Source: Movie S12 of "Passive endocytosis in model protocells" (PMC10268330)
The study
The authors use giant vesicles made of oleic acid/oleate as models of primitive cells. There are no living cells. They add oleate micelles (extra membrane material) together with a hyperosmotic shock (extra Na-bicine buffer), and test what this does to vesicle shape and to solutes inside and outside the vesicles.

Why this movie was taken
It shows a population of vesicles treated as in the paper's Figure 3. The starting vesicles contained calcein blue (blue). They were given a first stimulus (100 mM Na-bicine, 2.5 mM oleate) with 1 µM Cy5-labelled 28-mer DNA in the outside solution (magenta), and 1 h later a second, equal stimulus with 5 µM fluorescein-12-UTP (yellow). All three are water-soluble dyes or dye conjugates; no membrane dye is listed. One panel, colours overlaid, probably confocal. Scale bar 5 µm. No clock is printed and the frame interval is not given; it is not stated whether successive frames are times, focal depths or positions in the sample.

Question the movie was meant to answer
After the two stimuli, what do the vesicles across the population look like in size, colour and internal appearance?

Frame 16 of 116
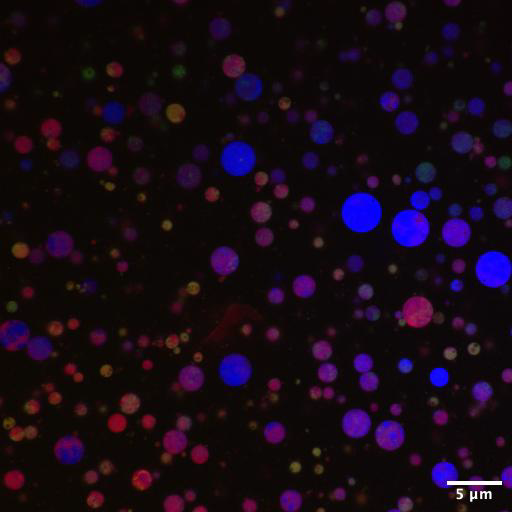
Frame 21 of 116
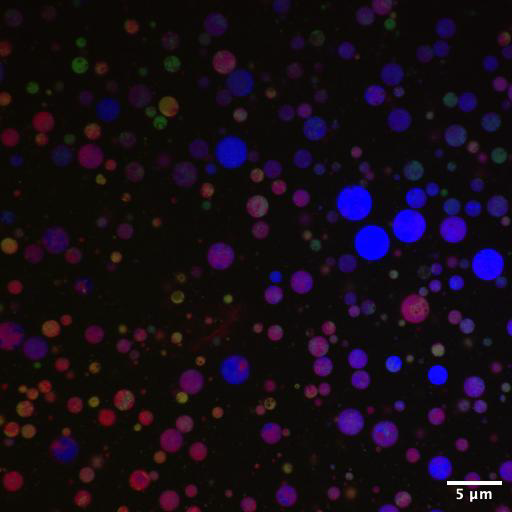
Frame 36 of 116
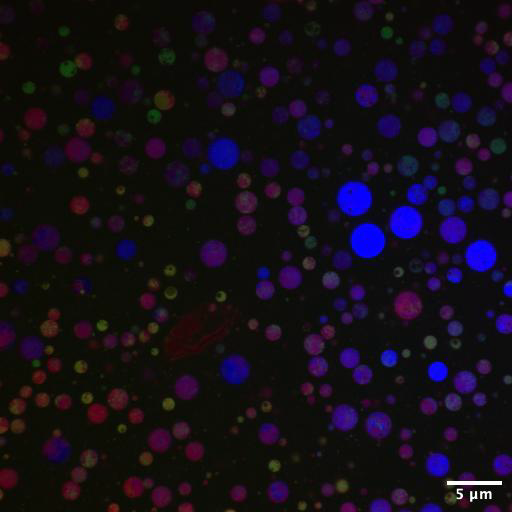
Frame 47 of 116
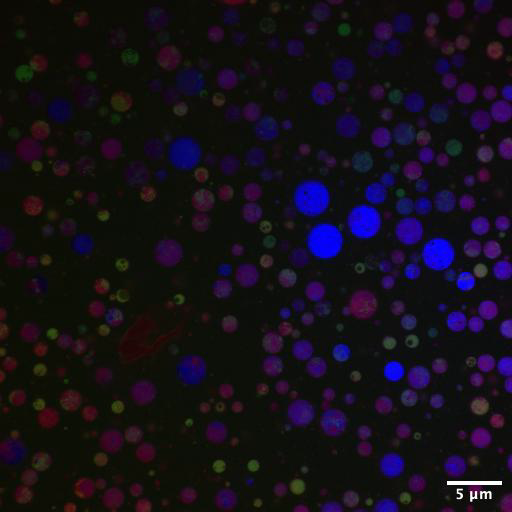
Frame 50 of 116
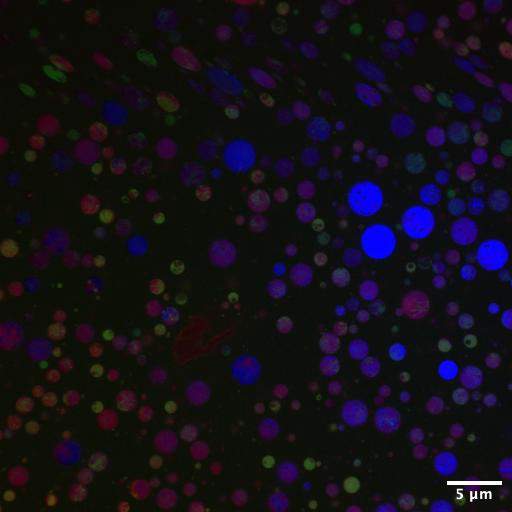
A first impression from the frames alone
Vesicles that contain the second-stimulus dye but apparently not the first. Seen: some vesicles are UTP-dominated and others combine calcein and UTP, with little Cy5, while nearby vesicles show clear Cy5; a smooth loss of Cy5 detection across the field cannot easily explain such local differences. Background: Cy5-DNA was put outside at the first stimulus and its removal is not stated, so anything trapping solution at the second stimulus should trap both dyes. Inference: the history code 'DNA = first, UTP = first or second' is not enough. Possibilities are selective entry of the small nucleotide through transient defects that stop a 28-mer, DNA depleted from the outside by earlier trapping or adsorption, UTP enriched at or on the membrane, or simply a Cy5 level of 1 µM versus 5 µM UTP falling below display threshold. Calcein blue staying inside the calcein/UTP vesicles argues against large, long-lived leaks.

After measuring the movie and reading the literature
Some vesicles trapped mostly the second dye
After two rounds of feeding, about one in ten of the artificial protocells that took up the second dye hold very little of the first; the liquid around them was not the same mixture throughout the movie, which may explain it without the membrane having to select the smaller molecule, but the cause was not tested.

The model protocells should carry a colour record: calcein blue from birth, red DNA from the first stimulus, fluorescent UTP from the second. If DNA is still outside when UTP arrives, anything sealed then should hold both. The first reader noticed vesicles with UTP and hardly any DNA.

They are there. At frame 21, 11 of 117 UTP-positive vesicles have red under half of green; at frame 47, 16 of 97; in frames 3, 7 and 10 together, 1 of 223. The examples are 1-2 um, up to about four times greener than red, near strongly red vesicles, and four of four profiled are filled. The blue-only vesicle followed shows no green, so calcein bleed-through is unlikely. A weak red signal remains and fades over time, so a little DNA is more likely than none, though compressed video could leak colour at this level.

The cause is untested. No movie shows the second stimulus arriving with dyes, and no premixed control exists. What is seen is that the outside was not one constant solution. Read against dark vesicles, its red/green ratio is about 1.5 in frame 1 (8 voids) and 0.2-0.7 in frames 25-60 (22 readings), and the background itself turns from red- to green-dominated. The greenest vesicles shift the same way. The one orange vesicle followed keeps its ratio from frame 2 to 21, so at least it stores its own liquid.

The Methods offer a plain reason: UTP, micelles and buffer, without DNA, were pipetted into an open well with no mixing described, and excess micelles form new vesicles, plausibly where UTP is highest and DNA lowest. That is inference, and several measurements do not help it: later green vesicles are two to three times poorer in red than the outside; no void could be read at frame 18, when they appear; at frame 110 the outside is red again (ratio 1.21) while 3 of 97 remain; the single early case, frame 7, sat in red liquid; and what is outside now need not be what they sealed in. Bleaching adds to the effect, since the lowest ratios are higher in a fresh field (0.55 against 0.16). I put uneven liquid at about one half and size-selective entry at one tenth.

The paper reports yellow compartments, new vesicles and orange mixtures; Fig. 3Biii pictures a blue vesicle with a yellow compartment. It does not count or name this class. The modest lesson is that colour alone is not a clean history code here; giving both dyes premixed at the second stimulus would decide.

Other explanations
(1) Cy5 bleaching or display limits. For: trapped Cy5 falls about 40% from frame 21 to 43 (3 of 3 Cy5-rich vesicles); 5th percentile R/G is 0.55 in a fresh field (frame 100) against 0.16 in the exposed one; bleaching while still out of focus is possible. Against: already about 4:1 green when first sharp, beside Cy5-rich neighbours. As sole cause 0.17. (2) Selective entry of the small nucleotide. For: small nucleotides cross fatty-acid membranes better than oligomers (established knowledge); not excluded if it happened before the outside was diluted. Against: many vesicles in the same field, blue-only or Cy5-rich, have no UTP; interior UTP is several times the imaged outside. Size-selection test not runnable. 0.10. (3) UTP on membrane or in multilamellar bodies. Against: 4 of 4 profiled are filled, but 1-2 um multilamellar bodies could look the same. 0.10. (4) DNA depleted from the bulk before the second stimulus by trapping or adsorption; a Cy5-positive sheet is visible. Against: frame 1 outside still has Cy5. 0.08. (5) Crosstalk, compression or shading: blue-only vesicle has no G; bright Cy5 neighbours argue against shading. 0.05.

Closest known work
Nearest opened: PMC10268330 (source): same experiment, same yellow-compartment and de novo vesicle classes. Left as new: only the count and ratio of UTP-rich, Cy5-poor vesicles and the changing outside ratio. PMC10859933 (passages opened): osmotic cycles make phospholipid giant vesicles bud inward and deliver outside cargo; no two-round dye test in the passages read. PMC8785185 (abstract only): endocytosis-like daughter vesicles under osmotic stress. PMC3434441 (abstract only): power-law entrapment in 100 nm liposomes; amount, not a two-dye ratio at 1-2 um. Preprint PMC10187163 not in the open collection.

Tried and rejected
Illumination fall-off alone (bright Cy5 neighbours in the same band). Calcein-blue bleed-through (blue-only vesicle shows no G). 'No Cy5 at all' (small signal that decays; colour leakage cannot be excluded). Small size as main cause: R/G correlates only weakly with diameter (rho about 0.3 in most frames, 0.06 in frame 90). Selective loss of DNA from a mixed vesicle: in the orange vesicle both dyes fall together (R 62 to 38, G 39 to 24, frames 21-43), although it looks olive later. One profile (g1 at frame 47) was off target and is ignored. S3 backgrounds were flat and say nothing about the plume, since the stimulus there carries no dye.

